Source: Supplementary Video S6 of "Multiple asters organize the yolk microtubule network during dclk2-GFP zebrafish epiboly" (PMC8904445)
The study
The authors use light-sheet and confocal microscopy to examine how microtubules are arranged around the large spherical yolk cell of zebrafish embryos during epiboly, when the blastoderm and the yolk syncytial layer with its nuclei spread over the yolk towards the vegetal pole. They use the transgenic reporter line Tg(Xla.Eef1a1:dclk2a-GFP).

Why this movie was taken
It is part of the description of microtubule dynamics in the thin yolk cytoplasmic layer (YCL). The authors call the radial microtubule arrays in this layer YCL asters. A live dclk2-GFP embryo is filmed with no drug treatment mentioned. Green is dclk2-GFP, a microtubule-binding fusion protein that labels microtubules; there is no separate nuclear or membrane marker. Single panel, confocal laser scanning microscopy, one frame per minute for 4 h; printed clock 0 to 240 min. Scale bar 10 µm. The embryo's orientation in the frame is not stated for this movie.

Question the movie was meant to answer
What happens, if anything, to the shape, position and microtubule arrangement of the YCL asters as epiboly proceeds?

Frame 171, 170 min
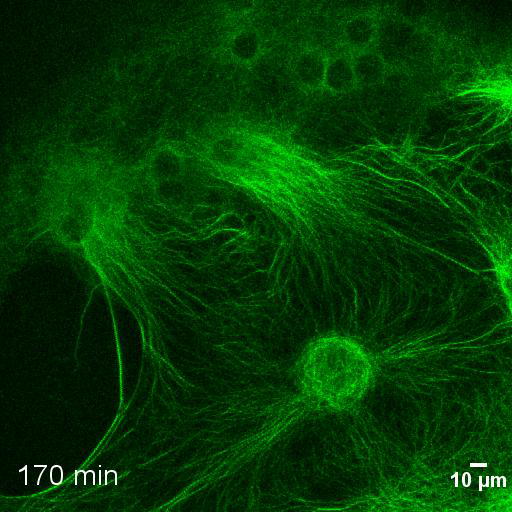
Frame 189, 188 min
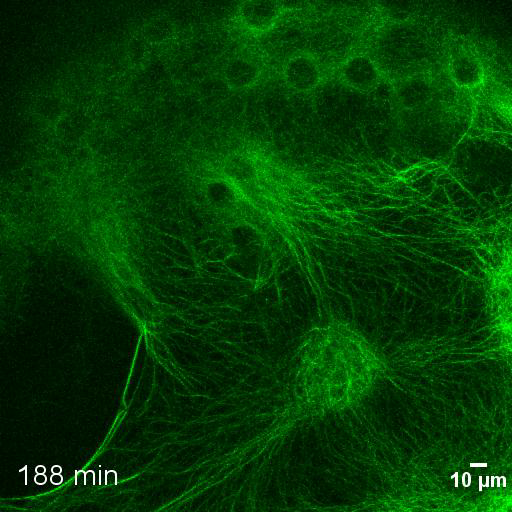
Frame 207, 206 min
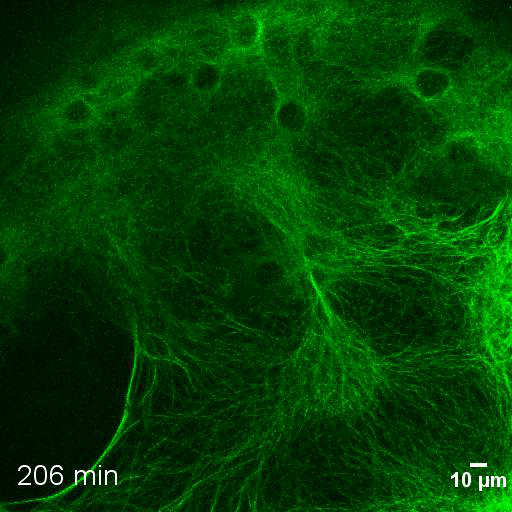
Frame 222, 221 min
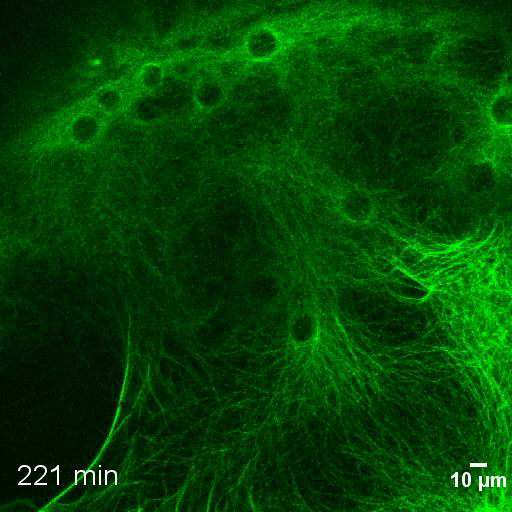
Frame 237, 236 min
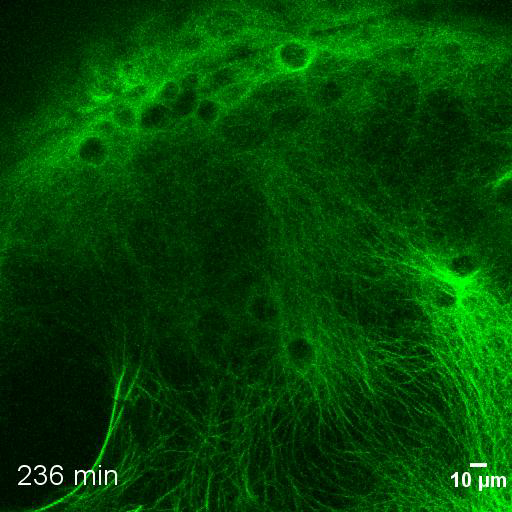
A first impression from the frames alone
Nucleus-like rounds settle at the heads of pre-existing asters, which then persist as fans spreading from the round. Seen: a dark round sits behind the apex of the dimmest-earlier aster (about 170-185 min). Another lodges where the lower aster's fibres diverge (about 211-240 min), and two flank the bright focus of the dense array (about 226-240 min). The lower array changes from core-centred to a one-sided fan beginning beside the round. Known: the usual yolk array is longitudinal and associated with external YSL nuclei. Inference: YSL nuclei may capture existing YCL microtubules and take over as their organising end, converting a free aster into part of a nucleus-linked array instead of simply destroying it. The alternative is that rounds are pushed by flow into places where fibres already converge.

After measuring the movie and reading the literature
Yolk nuclei lodge at fading microtubule asters
As nuclei of the fish yolk cell advance over starburst-shaped microtubule arrays, some lodge where the fibres converge, but in the one array measured the convergence came before the nucleus, and nothing here shows that nuclei become the lasting organisers.

What cannot be tested comes first. Takeover by nuclei would need plus-end comets or nucleation sites before and after docking, a nuclear label and depth. These recordings have none for this event, so takeover is untested directly; the evidence below bears on order and persistence only.

The yolk cell of this transgenic line carries microtubule asters without nuclei. As epiboly advances, the syncytial layer and its nuclei overrun them. Rounds about 14 µm across enter the heads of three of three named arrays. The authors' arrows in Fig. 3L mark such rounds as external yolk syncytial nuclei. In two of three arrays they remain to the end of the file, 13 to 25 minutes. In the third the round is squeezed between fibres and lost after 15 to 20 minutes. Only the lower array shows a round at the head of a one-sided fan to the end.

In that array, the one measured, the fan converges before the round is there. Its bare apex, placed by eye, scores 0.55 at frame 205, against a 95th percentile of 0.49 for random points and 0.44 for a known aster centre. The dense array's focus also forms before and as its upper round arrives, by eye.

Some measurements point the other way. The docked round scores at the 63rd percentile of random points, not exceptional, yet above the idle rounds at the 9th to 32nd. The fitted apex drifts sideways towards it, though the fit is loose. I cannot say whether the fan weakens after docking, because the scores had different centres.

Video S7 adds two events, one clear. There a nucleus advances about 56 µm in 20 minutes, one neighbour about 27 µm, and fibres gather in a collar on its leading side. That looks like brief capture. Nucleus and focus then separate and the fan dissolves. In the second event a nucleus touches only part of the fan. One neighbour, lying beside a bright focus, is a weak control for flow.

The best reading, at about 60%, is that nuclei move into asters already being reabsorbed and lodge for a time where fibres converge. Flow, and some real capture, remain possible. Transport of these nuclei along yolk microtubules is the accepted idea.

The source text already says asters interact with migrating nuclei while reabsorbed, citing this movie, and Supplementary Fig. S6B shows a nucleus at a fan head. New are only the sequence in one array and the collar in one event. The asters were not found in untreated wild-type embryos, so the claim stays within this line.

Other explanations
1. Capture and takeover as organising end (first reader), about 15%. For: S7 collar and fan tightening (1 of 2 events); docked round 63rd against 9th-32nd percentile for idle rounds; apex x drift. Against: convergence before docking in 1 of 1 measured array; focus and nucleus separate and the fan goes in the clear S7 event; left round lost. Not directly tested.
2. Passive flow pushing nuclei to where fibres converge, about 20%. For: cytoplasm and asters move together; no local flow was measured. Against: one S7 nucleus moves about twice as far as one neighbour; weak, n = 1.
3. Overlap at different depths, about 5%. For: one channel, no z data. Against: left round changes shape between fibres; S7 collar caps the nucleus.

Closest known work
Nearest: PMC8904445 (source, opened). Same event: asters interact with migrating e-YSN while reabsorbed, asters move animalwards and their fibres bias to AV. Left as new: only the sequence (convergence first in one array) and the transient collar (one clear event).
PMC12132318 (opened, passages): external YSL nuclei are thought to be transported along the yolk microtubule network vegetally, citing Fei et al. 2019; same transport idea, no YCL asters in the passages read.
PMC12912265 (opened, passages): e-YSN vegetal migration requires an intact microtubule network, citing Fei et al. 2019; no asters in the passages read.
PMC8248263 (Syne2b/nesprin-2, not opened, abstract opening only): nucleus-cytoskeleton linker in epiboly.
Fei et al. 2019 was not found by search and not read.

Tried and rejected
Dark-disc detection gave many false hits (2,250 detections), so only tracks of 10 or more detections were used and checked by eye. The lower round could not be followed across the stalk between f202 and f210, so its route is not claimed. The convergence fit is loose (residual 11-16 px, aster controls included); in S7 the apex's sideways drift starts before the nucleus arrives, so co-movement in x is not evidence of capture there. The fan score did not separate the docked round from random points but did from idle rounds; the bare-apex points were chosen by eye and the f205 value is the highest of three, so its comparison with random points is biased upward. My earlier statement that the fan weakens after docking is withdrawn: the before and after scores had different centres. Saturation prevents intensity claims at the dense focus.

